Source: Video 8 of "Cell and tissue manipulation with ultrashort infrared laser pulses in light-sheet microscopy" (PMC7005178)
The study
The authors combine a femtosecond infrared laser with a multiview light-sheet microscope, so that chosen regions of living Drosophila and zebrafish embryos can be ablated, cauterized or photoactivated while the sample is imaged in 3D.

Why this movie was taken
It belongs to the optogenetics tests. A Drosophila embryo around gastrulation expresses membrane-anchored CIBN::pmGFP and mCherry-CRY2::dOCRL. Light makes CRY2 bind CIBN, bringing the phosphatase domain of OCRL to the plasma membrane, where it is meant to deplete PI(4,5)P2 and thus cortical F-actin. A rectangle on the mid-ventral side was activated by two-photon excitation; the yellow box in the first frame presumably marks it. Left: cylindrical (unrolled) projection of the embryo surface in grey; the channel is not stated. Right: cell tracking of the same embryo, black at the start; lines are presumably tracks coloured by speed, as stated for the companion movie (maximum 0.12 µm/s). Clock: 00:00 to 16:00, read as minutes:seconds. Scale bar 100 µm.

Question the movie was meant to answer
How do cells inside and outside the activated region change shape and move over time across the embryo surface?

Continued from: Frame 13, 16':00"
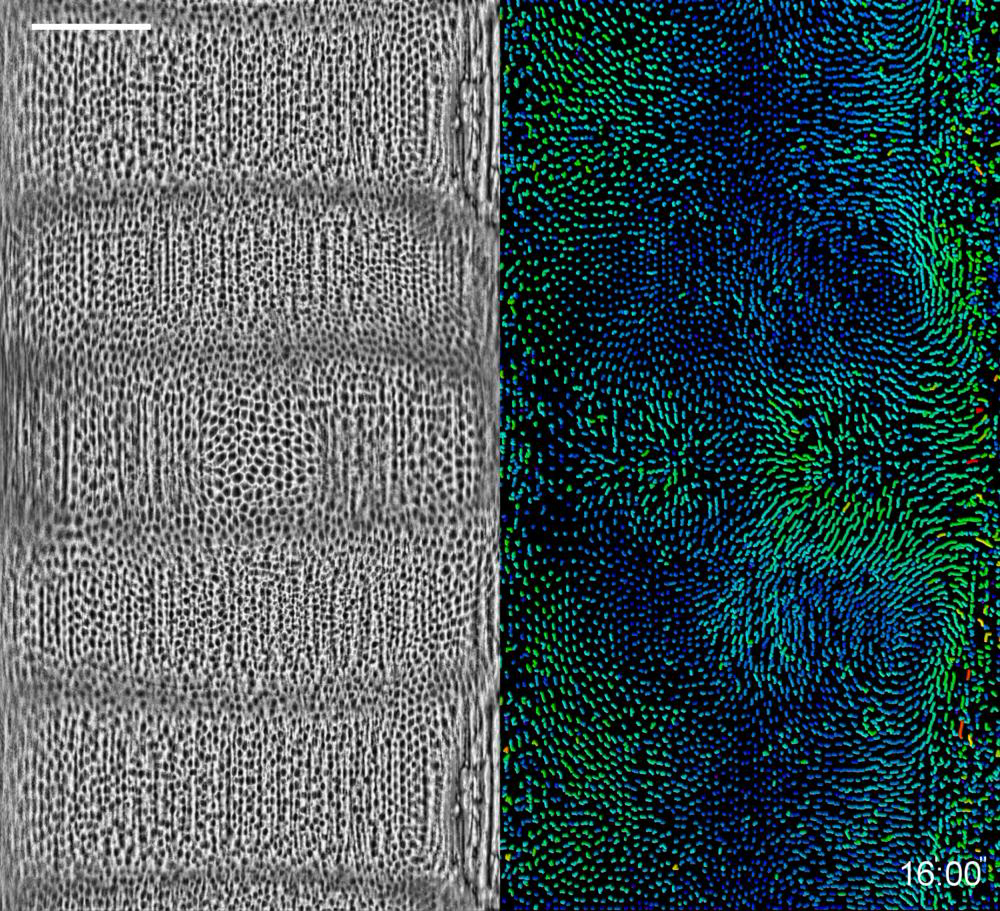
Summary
The embryo's epithelium acts as one mechanically connected sheet: junctions pass forces between cells, and actomyosin anchored to them normally narrows ventral apices before the mesoderm folds in. Until about 04'00" cells spread away from the ventral side, climbed dorsally around both flanks and closed on a nearly still dorsal mid-length region. A brief shared headward step at 05'20" was probably whole-embryo movement or registration. Between 05'20" and 08'00" ventral tissue switched from spreading to gathering, and cells converged on two midline sinks, one beyond each end of the activated patch. By 10'40" apices beyond the patch were small, hazy or elongated, while the patch area held about a quarter fewer, wider cells; widening then stopped. This probably reflects unactivated mesoderm contracting and stretching a cortex weakened by OCRL. From 12'00" the dorsal side of the posterior end moved headward, and by 16'00" elongated and rounded profiles, probably including pole cells, had appeared there. No continuous ventral furrow opened.

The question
The movie answers most of this. Inside the activated region, cells kept open polygonal apices, widened mainly along the head–tail axis between 04'00" and 10'40", moved slowly and stayed at the surface. Just outside, cells first spread and then closed on the two sinks; compare 02'40" with 10'40". Further away, flank cells moved dorsally at first, slowed to less than half that speed by 10'40", then moved toward the ventral midline, while the strongest motion shifted to the posterior end. The direction of motion comes from the shift of cell outlines, since tracks lack polarity. Depth is unseen. The cause is less secure: the patch already looked open at 00'00", and this movie has no unactivated control, OCRL signal or actin reporter. Other evidence supports OCRL. The companion 3D view shows membrane enrichment in the box from 00'00"; unactivated ventral midlines in two companion movies, with other constructs, folded along one continuous line; and the same optogenetic pair stretched activated cells and left neighbours hyper-constricted [PMC4683098].

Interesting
The first flow was not a response to the patch. A ventral source and dorsal sink before furrowing also occur in wild-type embryos, attributed to higher basal myosin dorsally [PMC5843464]. I am confident of the pattern here, and less so of its cause, as myosin is not shown. Imaging basal myosin with and without activation would test whether OCRL alters it.

The two sinks formed together but unequally: the posterior one was stronger at 10'40", and the anterior one nearly matched it by 13'20". Posterior mesoderm may contract earlier, or the patch may not sit centrally within the mesoderm. Strong posterior motion came later than the asymmetry, so pull from the posterior midgut is a less likely source. Shifting the patch would separate the first two.

The posterior moved dorsally although the ventral side had not folded. Endoderm invagination pulls on the germband even when mesoderm invagination is blocked [PMC4636290], so the two movements are probably independent. Whether ventral folding was blocked or merely late is unresolved here; earlier work found arrest when about 75 cells were activated, but two small furrows when only about 25 were [PMC4683098]. Cross-sections, longer imaging and unactivated siblings would decide.

